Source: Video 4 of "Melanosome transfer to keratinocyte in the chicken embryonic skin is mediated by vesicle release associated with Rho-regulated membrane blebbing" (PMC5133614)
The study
The authors label melanocyte precursors in chicken embryos, then film them in pieces of living skin that keep their three-dimensional structure, to ask how melanosomes (pigment organelles) pass from melanocytes to keratinocytes.

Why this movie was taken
It is part of the basic description of melanocyte behaviour at successive embryonic ages. It shows a dendrite (long cell process) of a labelled melanocyte in skin from an embryonic day 9 Hypeco nera (pigmented strain) embryo, with no Rho-pathway inhibition. Green is gapEGFP, a membrane-tethered EGFP that marks the plasma membrane, electroporated into the neural crest at day 2. Keratinocytes and melanosomes are not labelled. Single panel, confocal, one frame every 30 s for 630 s. No clock or scale bar is visible in the frames supplied.

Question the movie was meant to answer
How do the shape and plasma membrane of a melanocyte dendrite behave over about ten minutes at this age?

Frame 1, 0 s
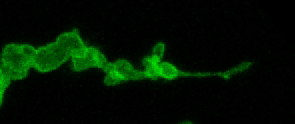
This melanocyte descends from a neural crest cell and, in the embryonic day 9 skin, reaches a dendrite out among keratinocytes, which are unlabelled and presumably occupy at least part of the dark space around it. Melanocytes make melanosomes, carry them along microtubules and actin into their dendrites, and pass them to keratinocytes; how that handover works is still debated, with engulfment of dendrite tips, membrane fusion, shed globules and exocytosis all proposed [PMC10379423]. The membrane-tethered gapEGFP reports mainly the melanocyte's surface, although the same GAP-43 sequence also reaches the trans-Golgi network and recycling endosomes in other cells [PMC6944663]. The movie can therefore test whether that surface is stable or continually remodelled over ten minutes, but cannot show pigment moving.

At the start the dendrite is far from a smooth cable. Its thicker part is a chain of rounded, membrane-rimmed swellings joined by narrower necks, with smaller lobes budding from its side, and gapEGFP is strongest where lobes crowd together, probably because membranes overlap there. Beyond the last swelling the dendrite thins abruptly to a fine strand that widens again into a slender, angled tip with a small spur. The rounded lobes suggest blebs, which in other cells form when Rho-driven actomyosin contraction pushes cytoplasm against weakly anchored membrane. Lasting varicosities, or moulding by neighbouring cells, could look the same; only movement will distinguish them.

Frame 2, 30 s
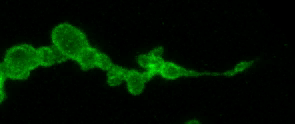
The dendrite is remodelling its surface within 30 s, which favours blebbing over the lasting varicosities I raised earlier. One bulge has become a large, smooth ovoid, while the broad segment beside it, toward the cell body, has narrowed to a small lobe and thin neck. Cytoplasm was probably squeezed from one into the other by local actomyosin contraction, although a lobe tilting through the optical plane could mimic part of this.

Farther out, the upper bulge has gone and a rounded lobe now protrudes from the opposite side, so the weak point in the cortex seems to shift. Near the last swelling, the finger-like lobe has shortened as a rounder one beside it filled out. In other cells, blebs inflate in seconds and retract over a minute or so as actin reassembles beneath them, a pace that fits here.

The last swelling persists, its junction with the fine strand now tapered rather than abrupt. The strand stays continuous to its tip, and no packet has visibly detached.

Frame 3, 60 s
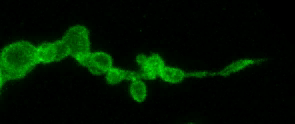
The dendrite's blebs are cycling: the large ovoid that filled by 30 s has already shrunk to a narrower, blunt lobe, so its retraction fits the pace expected as actin and myosin rebuild a cortex beneath the membrane. Its neighbours have filled out as it shrank. The segment just beyond it is now a rounded, clearly rimmed swelling, and the thin neck toward the cell body has widened again. Cytoplasm is probably being passed back and forth along the dendrite, although a change in focal plane could account for part of the difference.

The lobe that hung broadly from the shaft is now an ovoid on a narrow neck. Such a constriction could precede shedding of a membrane packet, but the lobe still appears attached and may simply be drawn back in.

At the far end, the tip has lengthened and thickened into a spindle with a finer point. The strand behind it has kept its width and gapEGFP signal, so the growing tip has not visibly emptied it. The tip may be advancing, or receiving membrane and cytoplasm carried through the strand from the shaft.

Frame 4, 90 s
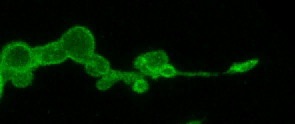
The dendrite is drawing in some blebs while inflating others, and the stalked lobe now looks more like a retracting bleb than a packet about to be shed. It has shrunk to a small sphere close against the shaft, with a brighter gapEGFP rim, as expected if its membrane folds or crowds as the volume leaves. The last swelling before the strand has likewise contracted to a small, bright ring, while the knobbly cluster beside it has expanded into a broader, dimmer swelling, so cytoplasm may have passed between them.

Nearer the cell body, the blunt lobe has refilled into a large sphere with a thin, smooth rim. Swelling, shrinking and refilling at one site within 90 s suggests a recurrently weak cortex there. A new bleb also bulges from beneath the most proximal swelling.

The tip has lost its fine point and become compact and brighter, so its membrane was probably gathered in and the advance I suggested was not sustained. The strand remains clear along most of its length. Only the short stretch just behind the tip is barely detectable, through thinning or leaving focus; separation cannot be concluded.

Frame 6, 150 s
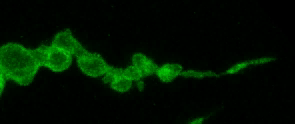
The dendrite has emptied its largest bleb and opened another nearby, on the opposite side of the shaft. The big sphere collapsed within 30 s to a narrow upright finger, then to a broader lobe with a small nub. As it shortened, a round, brightly rimmed bleb swelled from the underside of the neighbouring segment toward the cell body. Rebuilt cortex probably drives the collapse, and the displaced cytoplasm may burst out where the membrane is less firmly anchored, although this plane cannot show volume being conserved.

The swelling at the strand's base inflated and then shrank to a compact, bright body within 60 s. The stalked lobe is now a tiny, dim remnant, which fits resorption, though shedding or loss of focus remains possible.

The tip has regrown a fine point that persisted and thickened, so it alternates between extending and retracting. The strand is faintly traceable to it again, arguing against separation.

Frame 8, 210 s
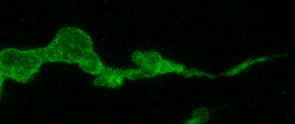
The dendrite has reopened its most active blebbing site, inflating a large bleb there within 30 s. By 180 s the underside bleb and the nubbed upper lobe had both been drawn into one smooth segment; by 210 s a broad, thin-rimmed dome had swelled from its upper side, near where the large sphere had collapsed. Opening and collapse have each fitted within a single frame interval at this site, so the movie cannot say which is faster. The return to one place supports a recurrently weak cortex there. The proximal swelling flattened as the dome filled, and the neck between them stayed open, so contraction toward the cell body probably drove cytoplasm outward, though a flat view cannot prove it.

Farther out, the shaft broke into a string of small lobes at 180 s; by 210 s the outermost had fused into a smoother taper leading into the strand. The tiny remnant of the stalked lobe is gone, its fate still unresolved.

The tip's fine point has lengthened and held its reach. The strand faded just behind the tip at 180 s but is traceable again, consistent with continuity. A separate process nearby also carries a rounded bleb, so blebbing is not unique to this dendrite.

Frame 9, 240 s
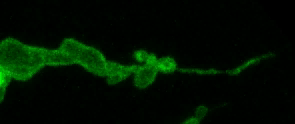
The dendrite is pulling in its large dome while its proximal swelling expands, the reverse of the last exchange. The dome has sunk to an angular shoulder with a more distinct gapEGFP rim, as expected if a contractile cortex has re-formed beneath it. The neck stayed open, so cytoplasm probably flowed back toward the cell body. Most of this collapse took only 30 s, about as long as the dome took to open, although faster phases could be hidden between frames.

Farther out, the smooth taper has broken up into small lobes: a bright-rimmed sphere caps the strand's base and a new bleb bulges below the shaft. Local contraction could do this, as could membrane tension that beads a thin tube.

The strand is now a straight, continuous thread running from that sphere to the tip, which argues strongly that they were never separated. The tip has shortened slightly. The neighbouring process's bleb has shrunk onto a narrow neck, with a faint filament beyond it.

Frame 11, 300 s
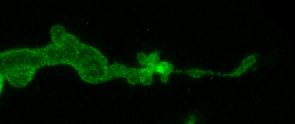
The dendrite keeps blebbing along its thick part while the cytoplasm reaching its thin end is probably redistributed. The 240 s shoulder did not simply retract: by 270 s its segment and the neck behind it had refilled into a rounded swelling, and by 300 s a finger-like lobe and a smaller one stood out from its upper side while the segment itself stayed full. The next segment outward grew steadily into a broad ovoid. Most of the thick part thus enlarged together, so cytoplasm probably entered from the cell body rather than only being traded between neighbours, although a shift in focus could add to it. The proximal swelling showed a membrane ring within its outline at 270 s, perhaps a bleb seen face-on, before an underside bleb stood out at 300 s.

The sphere at the strand's base filled to an ovoid, then collapsed to a bright, crowded knot as a spindle appeared along the strand. Contraction may have pushed cytoplasm into the strand, although tension-driven beading could do the same. The tip has shortened and thickened into a club, so its membrane is probably being gathered in rather than lost; the strand remains traceable. The neighbouring process's bleb and filament have disappeared, through retraction or loss of focus.

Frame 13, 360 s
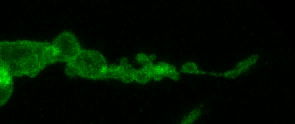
The dendrite is drawing in one bleb and reopening its most active site within the same 30 s. By 330 s the two upper lobes had merged into the shaft and a sphere had burst from the underside. By 360 s that sphere had shrunk to a small remnant as the shaft above it filled into an ovoid, and a thin-rimmed sphere had risen from the upper side, near where the earlier sphere and dome had opened.

The segment just beyond the proximal swelling was rounded and clearly rimmed at 330 s; by 360 s it had lost its round outline and narrowed modestly into a neck, with concentrated gapEGFP where it meets the new sphere. Part of its contents may have fed the sphere by local actomyosin contraction, though the narrowing is small and myosin is not labelled. The proximal swelling kept its width while its underside bleb flattened into it. A gapEGFP-rich region and a rounded lobe have come into view at the cell-body end.

The strand's spindle has become a one-sided bulge, which could be a bleb, although beading under tension is not excluded. The strand has shortened from both ends, probably absorbed into the knot and tip; its join to the knot is now faint. The tip's point extended, then partly withdrew. The neighbouring process has lengthened or entered focus.

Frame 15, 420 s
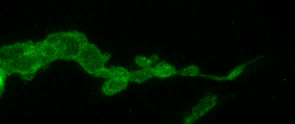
The dendrite seems to be passing a contraction outward: segments fill and empty in sequence toward the tip. By 390 s the sphere on the upper side had crumpled and the next ovoid outward had rounded up with a sharp gapEGFP rim above a pinched outlet, while the neck toward the cell body had regained its round outline. By 420 s that ovoid has narrowed, its outlet has widened, and a new bleb bulges from the shaft's underside just beyond. Cytoplasm released through the outlet probably inflated it, although the crumpled segment also broadened again, so some may have flowed back.

Farther out, the stalked upper lobe stretched and then shortened without visibly detaching. The knot has smoothed into a rounded swelling, clearly joined to the strand again. The strand's bulge has lasted and become more symmetrical, so a bleb and a bead held by membrane tension both remain possible.

The tip has slimmed and sent out a longer, finer point, probably using its gathered membrane. The neighbouring process has broadened into a club, or moved into focus.

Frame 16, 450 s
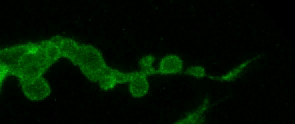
The dendrite has blebbed at three separate sites within 30 s, so one contraction passing outward cannot explain everything. The outward sequence does continue: the earlier underside bleb has shrunk to a small knot with concentrated gapEGFP, and a new sphere hangs from the shaft farther out. At the same time, near the cell body, a small underside nub has ballooned into a large, thin-rimmed sphere. The broad segment just beyond has narrowed, but it lost far less outline than the sphere's region gained, and the next segment outward hardly grew. The sphere was therefore probably filled largely from the cell body, driven by contraction there, although a flat view cannot measure volume.

Farthest out, the former knot has swollen into a sphere to one side of a shaft that has thinned, as expected if the cortex gave way locally and drained the neighbouring tube.

The strand's bulge has moved slightly toward the tip, perhaps as cytoplasm shifted. The tip is slimmer but has kept its reach. The neighbouring process has collapsed from a club to a point trailing a faint filament, or has left focus.

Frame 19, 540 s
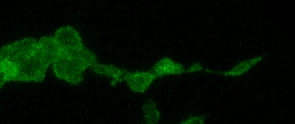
The dendrite has reabsorbed its largest bleb and reopened beyond it. By 480 s the big underside sphere had merged into the proximal swelling, leaving a flatter lower edge, as the next segment outward filled into a broad ovoid. That ovoid then shrank, and by 540 s a rimmed sphere had risen from the upper side, at the same active site as before, with a lobe beneath. Displaced cytoplasm probably fed these, although the upper sphere was blurred at 510 s and may partly have entered focus.

Farther out, the stalked lobe and underside knot dwindled without visibly detaching packets. The lower sphere shrank, then broadened into the shaft; the upper one collapsed into a compact, brighter swelling, as expected of gathered membrane.

The strand's bead moved tipward by 480 s, partly because the whole dendrite and its neighbour shifted that way, then moved back and shrank as the tip filled into a longer spindle, so some of its contents may have entered the tip. A gapEGFP-rich patch has been in view near the cell body since 480 s; a similar bright region lay at that end at 330 to 390 s. It could be folded membrane or an internal pool, since the GAP-43 tether also labels trans-Golgi network and recycling endosomes in other cells [PMC6944663]. A second neighbouring process has appeared.

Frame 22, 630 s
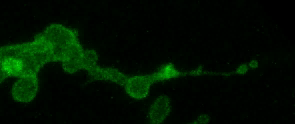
The dendrite is blebbing most strongly toward the cell body while its tip thins and breaks into beads. The proximal swelling rounded into a smooth ovoid by 570 s, then opened blebs on both faces by 600 s. By 630 s the upper one has shrunk to a low bump, while a larger, rimmed sphere hangs from the underside. A broad dome has also risen from the next segment outward, at the upper site that has opened repeatedly. The proximal swelling has narrowed meanwhile, so its contraction probably helped inflate the underside sphere and perhaps the dome. The gapEGFP-rich patch persists inside this changing outline, which favours an internal membrane pool over surface folds; gapEGFP gives similar patches inside other melanocytes of this study.

Farther out, a stalked sphere was drawn back toward the shaft, then broadened into a rounder swelling. The knot spread into the strand, then contracted into a small, bright body.

The tip's spindle dwindled to two small spheres, but a faint haze reaching beyond it at 570 and 600 s shows that part of the tip was leaving focus, so the shortening may be overstated. Tension-driven beading of an emptied tube is plausible; the outermost sphere could be a packet about to be shed, but the movie ends without proving detachment. Over ten minutes, the dendrite's overall course lasts while its surface is continually rebuilt.

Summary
This melanocyte holds a dendrite's course through embryonic skin while continually rebuilding its surface. Blebs probably form where actomyosin pressure pushes cytoplasm against weakly anchored membrane, then shrink as cortex re-forms; neither actin nor myosin is labelled.

At 0 s the dendrite was a chain of swellings ending in a thin strand and slender tip. A sphere filled by 90 s and collapsed within the next 30 s; a dome opened near the same place at 210 s and sank by 240 s. The proximal swelling flattened as that dome filled and expanded as it sank, suggesting cytoplasm moved between them. From 360 to 450 s successive segments filled in turn toward the tip, but at 450 s blebs opened at three sites, so no single contraction wave explains the pattern.

The strand faded at times just behind the tip but was continuous at 240 s. It carried a bulge from about 300 s that shrank by 540 s as the tip filled. By 630 s a large underside bleb stood near the cell body, and the tip had dwindled to two small spheres, partly while leaving focus. No packet was seen to detach, although one small stalked lobe disappeared after 150 s with its fate unresolved.

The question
The dendrite's membrane is highly dynamic at this age. Its thick part repeatedly forms and absorbs rounded blebs, many changing within one or two 30 s frames, while its tip lengthens, thickens and shrinks with little net advance: it reached farthest at 180 to 210 s and then withdrew. The frames at 0, 90, 240, 420 and 630 s show how completely the outline changes along a lasting path.

The movie answers the descriptive question clearly for this one dendrite. It answers only partly how the changes arise: a flat view cannot separate every shape change from focus, 30 s sampling misses fast inflation, and Rho activity was not tested here. In another movie of the study, melanocytes lacked blebs and bore filopodia after a Rho-kinase inhibitor, but blebs were already sparse before the drug label and focus shifted around it, so that movie alone is weak support for Rho control. This movie does not show pigment transfer or confirmed shedding.

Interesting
First, blebs reopened near one upper site at irregular intervals (30, 90, 210, 360, 540 and 630 s), suggesting a locally weak cortex or recurrent contraction. I am confident of the recurrence, but not of its cause. Fast volumetric imaging of actin, myosin and membrane, with local myosin inhibition, would test this.

Second, a gapEGFP-rich patch stood near the cell body from 480 s, and at 630 s lay inside the outline of the proximal swelling. It could be an internal membrane pool, because the GAP-43 tether also reaches trans-Golgi network and recycling endosomes in other cells [PMC6944663] and gapEGFP marks similar patches inside other melanocytes of the study, or folded or overlapping membrane. My confidence in a pool is moderate. Endosome and Golgi markers, an extracellular membrane dye and z-stacks would distinguish these.

Third, the tip ended as two small spheres on a faint strand (630 s). The beading is clear, but its cause is not: tension on an emptied tube, preparation for shedding and light damage are all possible. gapEGFP dimmed by about a quarter, mostly in the first five minutes, so bleaching did not coincide with the beading. Longer, low-dose imaging with labelled keratinocytes and melanosomes would show whether the spheres detach, carry pigment or are reabsorbed.

